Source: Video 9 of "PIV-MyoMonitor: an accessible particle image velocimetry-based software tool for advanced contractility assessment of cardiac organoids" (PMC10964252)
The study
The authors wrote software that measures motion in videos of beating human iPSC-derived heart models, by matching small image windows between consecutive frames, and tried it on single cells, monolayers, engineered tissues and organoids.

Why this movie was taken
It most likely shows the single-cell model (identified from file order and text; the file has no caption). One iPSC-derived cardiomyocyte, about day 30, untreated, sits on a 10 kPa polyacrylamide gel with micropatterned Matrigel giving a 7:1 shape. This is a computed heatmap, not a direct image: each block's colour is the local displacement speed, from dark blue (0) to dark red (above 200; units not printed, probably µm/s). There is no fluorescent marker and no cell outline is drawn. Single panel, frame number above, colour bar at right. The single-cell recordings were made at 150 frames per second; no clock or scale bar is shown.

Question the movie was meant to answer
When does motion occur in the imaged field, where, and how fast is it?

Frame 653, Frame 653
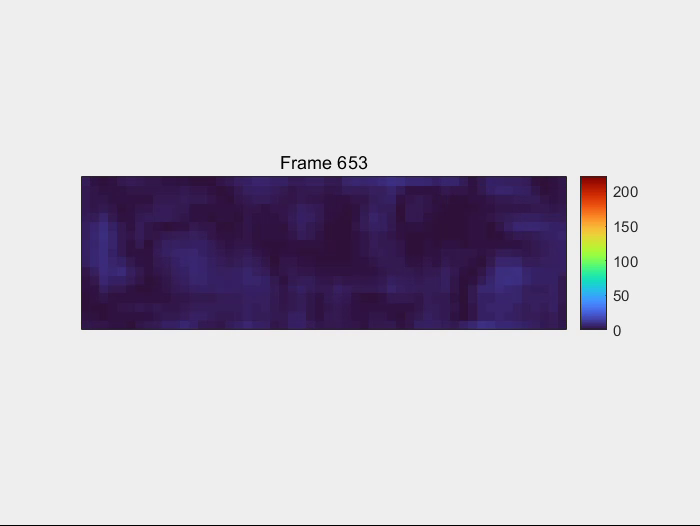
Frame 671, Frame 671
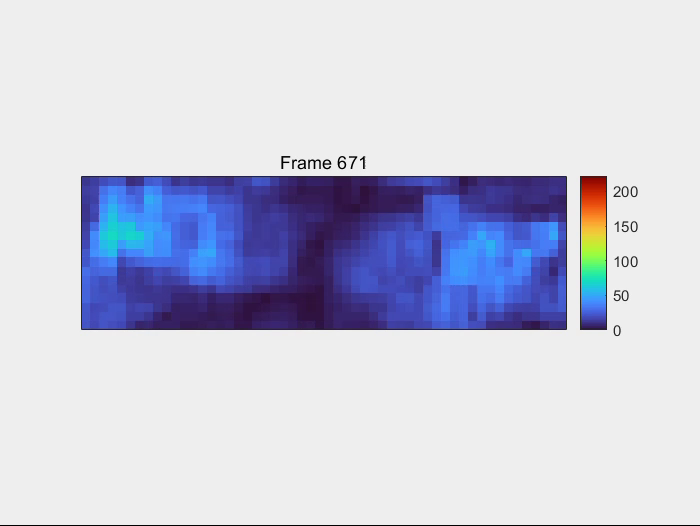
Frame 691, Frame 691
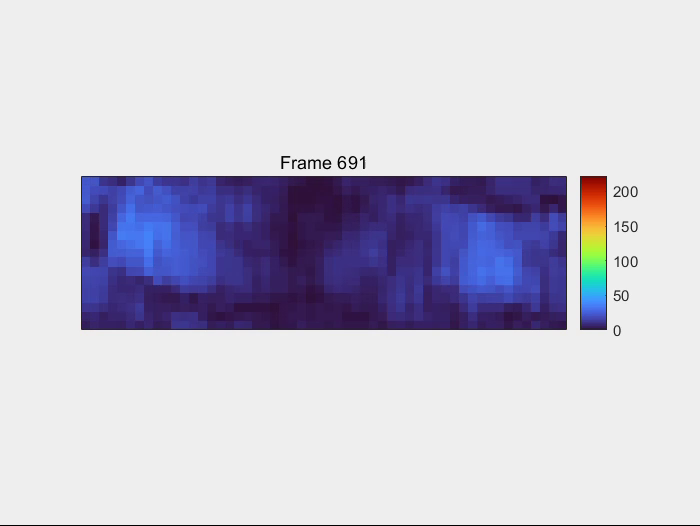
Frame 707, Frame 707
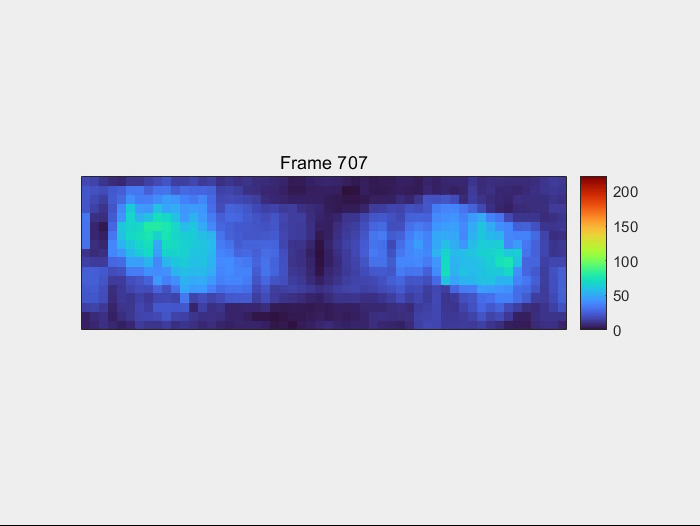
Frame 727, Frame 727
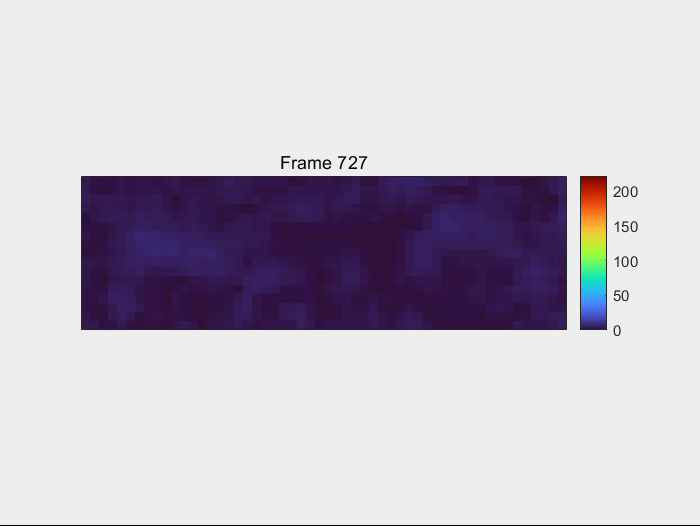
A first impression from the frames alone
Re-lengthening starts at the same inner, off-centre site in every beat, while the ends are still finishing shortening. The map shows weak inner motion (about 5) at the turning point, when the ends are almost still; frame 115 shows it as a faint patch inside the non-nuclear half. According to the notes, the matching bright-field recording shows this material already moving outward while the ends creep inward, in all five beats. In isolated myofibrils, relaxation is known to begin when weaker sarcomeres yield. A site that repeats argues against purely random yielding. Inference: a lasting local property, such as faster calcium removal, fewer parallel myofibrils or weaker adhesion, sets where relaxation starts. The cell then briefly lengthens inside while its outer parts still shorten.

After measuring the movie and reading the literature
Heart cell lengthens first beside its nucleus
In five of five beats of one stem-cell-derived heart muscle cell, a short stretch beside the nucleus began to lengthen roughly 40-110 thousandths of a second before the cell's ends stopped shortening; the cause was not tested.

A patterned heart muscle cell shortens towards its middle and then springs back. The first reader proposed that re-lengthening begins at a fixed inner site on the side away from the nucleus while the ends still shorten. In one cell, five of five beats, something close to this happens, but elsewhere.

The limits come first. The needed tests of cause (calcium, Z-disc labels, a second cell, an off-centre nucleus) could not be run with these movies. Two measurements went against a whole-width effect: above and below the nucleus the early lengthening is small or absent (0.14 px and about zero, against 0.49 px at nuclear height), and droplets spanning the nucleus show no lead.

The faint heatmap patch repeats in five of five beats, 3.7-5.2 against 2.99 ± 0.21 at rest, but beats 1 and 3 do not exceed the resting maximum of 4.8. Speed has no sign, so I measured signed motion in Video10. Non-nuclear material does move outward while the ends creep inward, five of five. Yet its own segment is still shortening or flat: it is carried. The segment that lengthens lies between the perinuclear granules and the nucleus. It reaches minimum length 2-6 frames before the turn and is earliest in every beat; the ends follow 6-12 frames later. Tracking granules and nucleolus as landmarks gives a lead of 8-16 frames over the ends. Contrast normalisation does not change this.

The same zone is also first to shorten, tied with its neighbour in three of five beats, by one or two samples over the nearest other segments; in the upper band the right end starts as early. It shortens as much as most of the cell (three beats), so it is not a weak link. Early on and early off fits a local lead in activation, for which perinuclear calcium release in embryonic cardiomyocytes is a precedent. But because the effect is concentrated at nuclear height, movement or recoil of the nucleus and its surroundings is nearly as likely. What is seen is an order of events; its cause is untested.

The source paper reports only that motion is greatest at the edge and plots a whole-field trace; Fig 4 and Table1 add no regional timing. The nearest paper I opened describes mostly random, partly persistent, sarcomere differences in patterned stem-cell cardiomyocytes, and myofibril relaxation is known to start unevenly. What remains new is small: one cell whose earliest segment is the same in every beat. 'Beside the nucleus' and 'middle of the cell' cannot be separated here.

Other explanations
1. Movement or recoil of the nucleus and surrounding organelles: the granule-nucleolus gap may report nucleus against cytoplasm and not sarcomere lengthening. For: effect largest at nuclear height, small above, nearly absent in the mean below; droplets spanning the nucleus show no lead; the perinuclear microtubule cage buckles in systole and might give a restoring force (PMC12611788). Against: the band above also turns at -2 to -4 in 5/5 beats, and recoil does not by itself explain early shortening. About 0.35.

2. Weak-segment 'give' (fewer parallel myofibrils). For: fast relaxation of isolated myofibrils starts when weaker sarcomeres lengthen (PMC7932984); the nucleus segment 300-350 does shorten least, 6.5%. Against: 250-300 shortens as much as elsewhere and leads onset. About 0.15.

3. Faster local calcium removal or weaker adhesion alone: predicts early relaxation, not early onset. Below 0.1, untested directly.

4. Random sarcomere yielding only: against, same segment in 5/5 beats at about 50 px scale. Below 0.05.

5. Artefact of focus, contrast or compression: three methods agree (authors' speed map for the patch, my flow, template tracking), but out-of-plane motion near the nucleus is not excluded. About 0.1.

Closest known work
Nearest: PMC13574337 (opened, passages), hiPSC-cardiomyocytes on micropatterned soft gels with labelled Z-lines. Same: unequal sarcomere motion within a beat; a mixture of persistent and random differences; yielding suggested to help relaxation. Differs: single sarcomeres, mostly random between beats; passages read do not describe a fixed segment beside the nucleus. Left as new: one cell in which the same perinuclear segment is first in 5/5 beats, in onset (or tied) and in re-lengthening.

PMC7932984 (opened, passages): relaxation of isolated myofibrils begins with give of a few weaker sarcomeres. Same: non-uniform start. Differs: skinned, no nucleus, no onset lead.

PMC5789715 (opened, passages): embryonic mouse cardiomyocytes, perinuclear SR as origin of triggering calcium. Same: perinuclear start. Differs: calcium, no strain.

PMC12611788 (opened, passages): coupling of nearby sarcomere strain to nuclear strain in adult cardiomyocytes. Differs: no comparison with the ends in the passages read.

PMC3984432 (opened, passages): sector-wise motion of single iPSC-cardiomyocytes. Differs: displacement by sector, no patterned axis or strain order.

PMC9013801 (search listing only, not opened): sarcomere length variability with contractile state.

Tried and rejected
Lengthening on the non-nuclear side: rejected; that material is carried outward while still shortening or flat. Weak central segment: disfavoured for 250-300 by its full shortening. Overstretch past rest length: not seen, maximum +0.009 for 250-300. Left-right matching bias: excluded by flip. Drift: segment lengths are differences, so common drift cancels. Droplets as a lead test: negative. Templates that failed far from the turn (stripe130 at -24 frames, dish mark at x=500) were not used; nucleolus to right nuclear edge was too noisy to time (+2, -4, -4, 0, +2). A first control run returned nothing and was repeated. Correction to my first version: the unused decoded movie was Video8.AVI, not Video14; lead ranges are now taken beat by beat.

